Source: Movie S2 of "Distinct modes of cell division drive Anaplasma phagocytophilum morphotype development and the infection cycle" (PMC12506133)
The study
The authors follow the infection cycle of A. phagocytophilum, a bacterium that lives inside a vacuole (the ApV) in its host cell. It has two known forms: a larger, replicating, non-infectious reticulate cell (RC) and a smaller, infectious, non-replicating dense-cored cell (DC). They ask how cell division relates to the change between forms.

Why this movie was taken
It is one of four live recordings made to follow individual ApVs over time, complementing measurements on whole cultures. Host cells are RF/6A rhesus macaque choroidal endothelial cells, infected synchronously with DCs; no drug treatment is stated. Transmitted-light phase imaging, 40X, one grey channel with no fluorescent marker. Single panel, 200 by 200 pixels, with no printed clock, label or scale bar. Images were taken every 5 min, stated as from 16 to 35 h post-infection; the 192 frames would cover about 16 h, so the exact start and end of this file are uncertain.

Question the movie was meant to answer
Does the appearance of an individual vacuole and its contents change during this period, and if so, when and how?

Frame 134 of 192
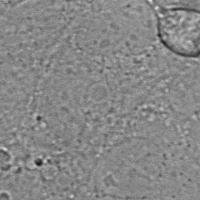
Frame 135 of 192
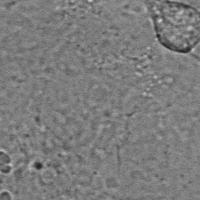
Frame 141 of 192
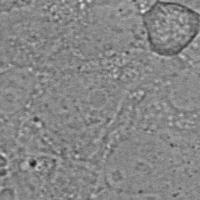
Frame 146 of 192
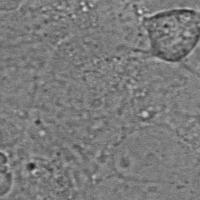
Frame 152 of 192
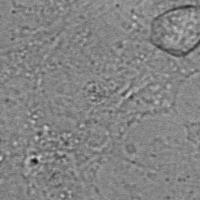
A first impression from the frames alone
Vacuole expansion stops about an hour before its contents become granular. Seen: the smooth disc widens until about frame 135, then holds its width through frame 145 and through the granular switch at 146-152. Inference: if width follows bacterial number while the vacuole is tightly filled, the pause could mark slowing or arrest of RC division before the bacteria change, which is the order the study asks about. Membrane supply could also have become limiting. The rim is faint, so the exact plateau time is soft.

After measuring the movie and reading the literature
One bacterial vacuole may pause growth, then enlarges
In one recording, a vacuole full of Anaplasma bacteria appears to keep the same width for about 80 minutes around the moment its contents turn grainy and then enlarges again, but two other vacuoles widened as they turned grainy, and a change in how the edge looks could explain the pause.

The claim first meets evidence against it. Of three vacuoles whose width could be measured across the granular switch, only one, in Movie S2, stays flat through it; two in Movie S4 widen at or around the switch. No marker of bacterial number or division exists in these movies, so the proposed cause is untested.

Anaplasma vacuoles change from a faint smooth disc, taken to hold dividing reticulate cells, to a grainy one, taken to hold dense-cored cells. In S2 the edge radius is 10.8 pixels at frames 126-134, 11.3 at 135-145, 11.1 at 146-151 and 12.9 at 176-192. Graining begins at 146 and is strong from 149. A flat stretch from 135 to 151 fits better than a straight line, a gain that simulated straight growth with the measured autocorrelation reaches in 0.7% of runs, or 6% with stronger autocorrelation. Expansion then resumes, adding about 60% in volume. 'Stops' should read 'may pause', and the pause spans the switch.

A physical pause is not established. Steady growth plus one 0.7-pixel shift of the apparent edge at frame 146, when the rim changes appearance, fits equally well and yields the observed gain in 19% of simulations. The stretch before the switch, taken alone, allows ordinary growth. Synthetic rings show that late-stage growth differs from none by about one standard deviation. The same vacuole was also flat at frames 105-120 with no graining. Against the edge-shift account, the two S4 vacuoles step outward rather than inward, and the ring peak in S2 is flat as well.

S4 gives a narrower, weaker echo: vacuole C is flat for an hour before graining, at a slope below the relative growth rate of S2; vacuole B is flat too, but its interval includes that rate. Earlier growth was not measured in either, so neither shows a stop. Vacuoles in S1, S3 and the large one in S4 could not be measured before graining.

Width is also a poor count of bacteria: S2 enlarges after the switch, and the paper's electron micrographs show free lumen in dense-cored vacuoles. The paper uses the movies for timing; Fig. 3B skips the interval and Fig. 11 only draws similar sizes. The nearest opened paper, on Chlamydia, finds inclusion growth mostly over by 28 hours with conversion from 24, in fixed populations. What would be new is a brief pause in one live Anaplasma vacuole; none was found in the searches made.

Verdict: a pause in one vacuole, partly confirmed, more likely apparent or irregular growth than a developmental step.

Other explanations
(1) Real transient pause in expansion in the S2 ApV, about 30%. For: plateau beats line. Against: not separable from an edge step; S4 B and C do not stay flat through the switch; 1 ApV.
(2) RC division slows or stops before conversion, about 7%, a subset of rival 1. For: compatible with the paper's model, binary fission then asymmetric division; S4 C, and less surely B, are flat before the switch. Against: no division marker, so not testable here; the S2 stretch before the switch alone is uninformative; S2 gains about 60% volume after granulation, and TEM shows DC vacuoles with visible free lumen (Fig. 5A), so width need not count bacteria.
(3) Membrane supply limiting, about 3%, also within rival 1. Against: expansion resumes; no membrane label, not testable.
(4) Tracking noise alone, about 10%. For: growing and constant synthetic rings overlap; with autocorrelation 0.5 noise gives the BIC gain in 6% of runs. Against: 0.7% at the measured autocorrelation.

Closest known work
NEAREST: PMC5752669 (opened, passages): Chlamydia 3D EM of 155 inclusions; growth mainly before 28 hpi, conversion onset at 24 hpi, volume proportional to bacterial number. Same: slowing vacuole growth near conversion. Differs: other organism, fixed populations. Left as new: only a possible brief pause in one live Anaplasma vacuole.
PMC12506133 (source, passages and figures opened): same vacuole and switch; no width trace found.
PMC7567582 (opened, passages): live single Chlamydia inclusions; development tied to growth rate and division required for EB development; reporters, no width pause in passages read.
PMC13293403 (opened, passages): A. phagocytophilum release and actin; no width course in passages read.
PMC2769264 (not opened; abstract opening only): time-lapse of the Chlamydia cycle.

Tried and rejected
First tracker with smoothness prior quantised radius at 0.5 px and could impose flatness; replaced by unsmoothed per-frame and 4-frame-block edges. Duplicate frames: none found; sharpness varies, so focus moves. Fits of S4 ApV A before about frame 75 locked on outer halo or inner grains, and the S3 fit began on the wrong object and later circled the halo; both discarded. S1 has no visible rim before about frame 32. My earlier wording that S4 B and C support the pause is withdrawn: they are flat before granulation but widen with it. Tests that cannot be run here: bacterial number or division marker, membrane label, independent calibration of the apparent edge, blind fits of many ApVs.

